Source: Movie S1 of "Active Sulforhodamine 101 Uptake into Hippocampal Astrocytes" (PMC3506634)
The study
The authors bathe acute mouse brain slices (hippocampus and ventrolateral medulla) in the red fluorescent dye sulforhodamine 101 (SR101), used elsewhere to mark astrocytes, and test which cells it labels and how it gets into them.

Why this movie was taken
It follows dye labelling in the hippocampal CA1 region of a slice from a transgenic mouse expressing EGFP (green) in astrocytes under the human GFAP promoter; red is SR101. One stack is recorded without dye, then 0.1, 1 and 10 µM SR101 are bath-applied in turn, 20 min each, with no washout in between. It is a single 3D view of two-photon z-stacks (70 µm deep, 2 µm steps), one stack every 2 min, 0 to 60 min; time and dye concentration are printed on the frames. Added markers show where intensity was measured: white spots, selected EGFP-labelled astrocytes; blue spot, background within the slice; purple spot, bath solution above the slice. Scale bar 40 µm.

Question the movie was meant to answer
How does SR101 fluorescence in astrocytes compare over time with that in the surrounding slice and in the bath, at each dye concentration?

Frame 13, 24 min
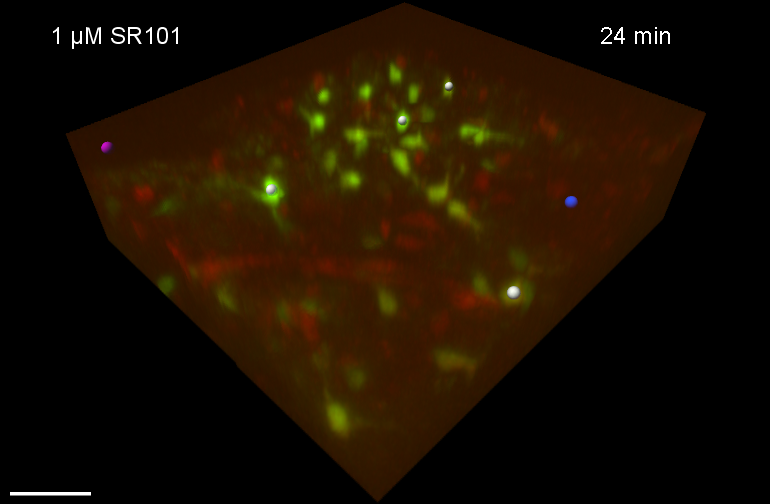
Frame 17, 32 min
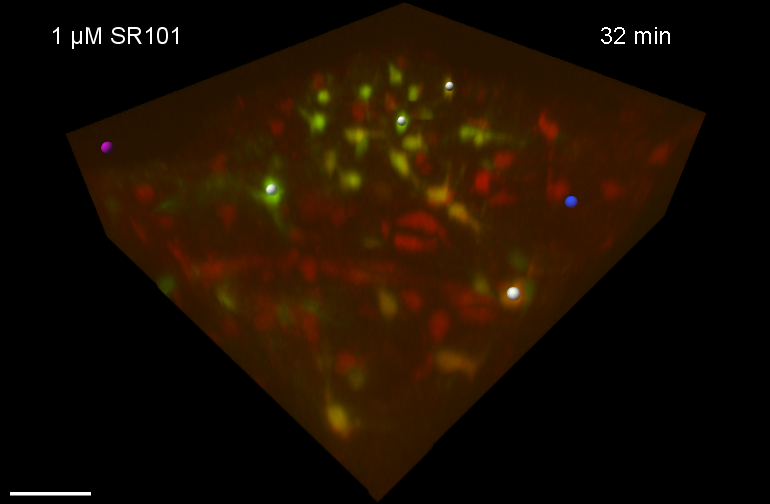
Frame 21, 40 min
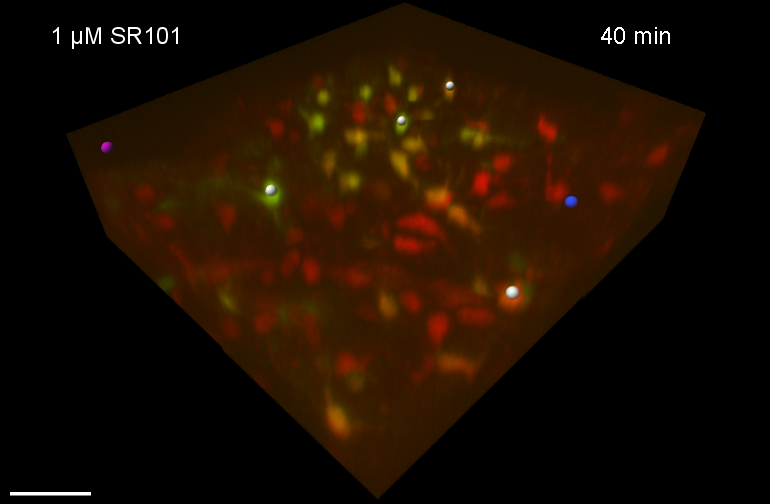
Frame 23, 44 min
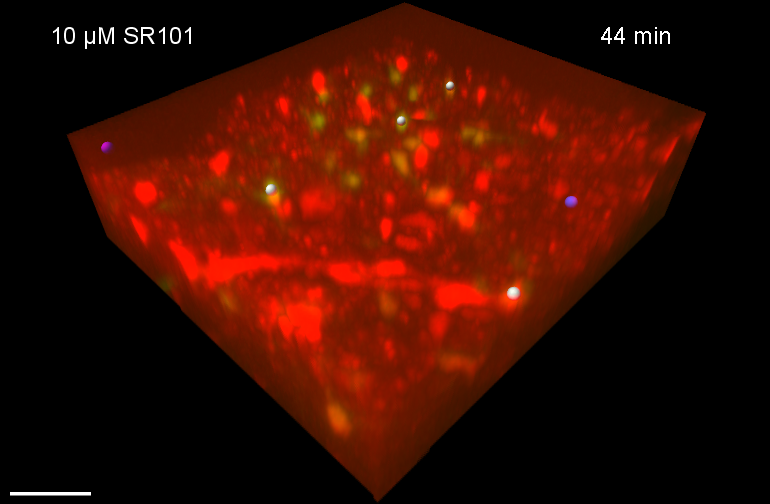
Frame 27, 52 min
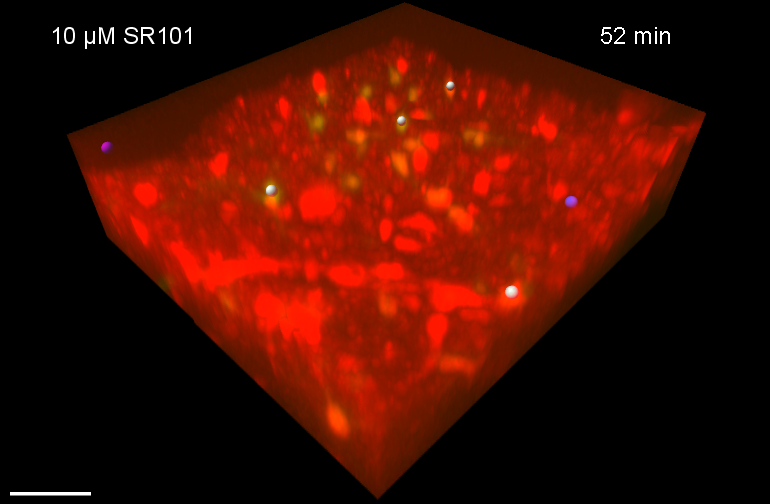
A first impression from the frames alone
Slow-loading cells appear to dim for one stack just as the dose rises tenfold. Frames: the cells brightest in SR101 at 40 min look duller at 42 min, and the thin process near the background marker is lost, while the long band and the cluster beside it flare in the same stack. Most of these cells recover over the next stacks. Established knowledge: more dye outside should not lower the content of cells that are still loading. Inference: the simplest explanation is brighter overlying tissue hiding deeper cells in a blended 3D rendering, or a focus or gain shift during solution exchange. A brief dye loss, self-quenching or a volume change would be more interesting. The opposite behaviour of the two cell groups makes the raw planes worth inspecting.

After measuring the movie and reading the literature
Loaded cells lose contrast, not brightness, at 42 min
When ten times more red dye reaches the brain slice, already labelled cells look duller for one picture because the tissue around them brightens more than they do; the cells' own brightness does not fall, although the movie alone cannot prove that no dye left them.

Two decisive tests could not be run: raw z-planes are not available, and there is no other movie or mock solution switch. What follows rests on one rendered movie and the paper's own plot.

Hippocampal astrocytes and similar EGFP-negative cells gather SR101 slowly. The reader saw that cells bright after 20 min in 1 µM dye looked duller in the first stack at 10 µM. If real, that would mean sudden dye loss, quenching or a volume change.

The dulling is contrast, not brightness. Among 20 well-loaded EGFP-negative spots, chosen without regard to this step, signal above background falls in 18, but raw brightness falls in 2 and the local peak in none. A planted loss of 5% was detected in all 20, though that test did not model added blur. EGFP-positive cells behave alike: net falls in 21 of 22, raw in none. Over all 84 spots raw red rises by a median 13 levels while background rises 31. The thin process remains, its peak going from 90 to 109.

The display is the likely reason. Marker colours do not fade as dye in front brightens, which argues against hiding by opaque tissue, and one marker does not gain red from its surroundings, which argues against simple adding. In a brightest-point view, dye filling the tissue lifts dark areas and barely changes bright cells. The rise shrinks with starting brightness as expected, from +31 to about +9. The fit is not exact: a pure maximum model predicts no change on cells, pure adding +30, and +13 was seen.

The stack was caught mid-exchange, with bath brightness between its 40 and 44 min values. That cells fill more slowly than the space around them is my inference.

Against this reading, 17 patches dim, all on one side of cells, and falls above 15 levels are commoner (1.4%) than before (0.0-0.3%). They need shifts of 0.9-3 pixels; EGFP cells moved about half a pixel. Drift explains part; uneven drift or deconvolution is untested. A small dye loss masked by blur is not strictly excluded.

The authors measured 3D spots. Fig 5F shows EGFP-positive astrocytes rising slightly at the first 10 µM point while background jumps; Fig 5G shows poorer contrast at 10 than 1 µM. For EGFP-negative cells only this movie speaks. The first dose step, with little background rise, shows no comparable drop. I conclude: a display and contrast effect, implicit in the paper, of low interest.

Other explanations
(a) Overlying tissue HIDING deeper cells by opacity (the first reader's lead idea): 0.03. For: cells look dull. Against: marker colours are not attenuated as dye in front brightens (2 of 2 markers) and cell peaks fall in 0 of 20. A display effect in the broader sense is right.
(b) Gain or laser change: 0.02. Against: EGFP ratio 0.959 versus 0.960 and 0.961 at the two steps before. A red-only gain change is not tested by EGFP, but background and cells do not change together.
(c) Focus or tissue shift as main cause: 0.05. For: slow red images move about 2.7 px up at frame 22; edge patches lie on one side; 1.4% of pixels fall over 15 levels. Against: EGFP cells move about 0.4 px; shifts up to 2.8 px at frames 11-13 gave no comparable contrast loss; rising background on the upper flank also pulls the red centroid. A minor contributor.
(d) Brief dye loss, self-quenching or volume change: 0.02. For: the edge residue; and extra light from blur or overlying dye (up to about 10-15 levels) could mask a small loss, which my planted-loss test did not model. Against: no peak falls (0 of 20), no dip in Fig 5F, and the eight named spots gain 30-60 levels at 44 min.

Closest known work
Nearest: PMC3506634 (opened; source). Same cells and dose step, no dip in Fig 5F, poorer contrast at 10 than 1 µM. Left over as new: only that EGFP-negative cells show the same contrast loss in one movie, which is expected. PMC5499208 (opened passages): maximum projection loses contrast near foreground and can mislead; same display issue, no dye wash-in. PMC5328990 (opened passages): SR101 protocols, slices usually 0.5-1 µM followed by removal of excess dye; no transient dimming in the passages read. PMC4286632 (opened passages): OATP1C1 uptake; spots judged against surrounding background; no such dose step in the passages read. PMC7895399 (not opened; abstract opening only): self-quenching at high concentration.

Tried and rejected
Whole-image registration gave a 2.2 px red shift at frame 22 and almost none in green; not taken at face value, since new dye changes the red pattern and fixed markers and borders anchor green. Per-cell green fitting recovered an imposed -0.8 px as -0.81 and gave -0.46 px. A pure shift explanation of the edge patches works only in part. A first group of 38 slow cells was chosen partly by its small 21-22 rise, so it is replaced by the 20 spots chosen without it. Pure maximum model (predicts 0) and pure adding (predicts +30) both miss the observed +13. Opacity blending rejected by the markers. Green constancy on the blue marker does not exclude adding, because ring green is also constant. Fast structures saturate from frame 22 on.

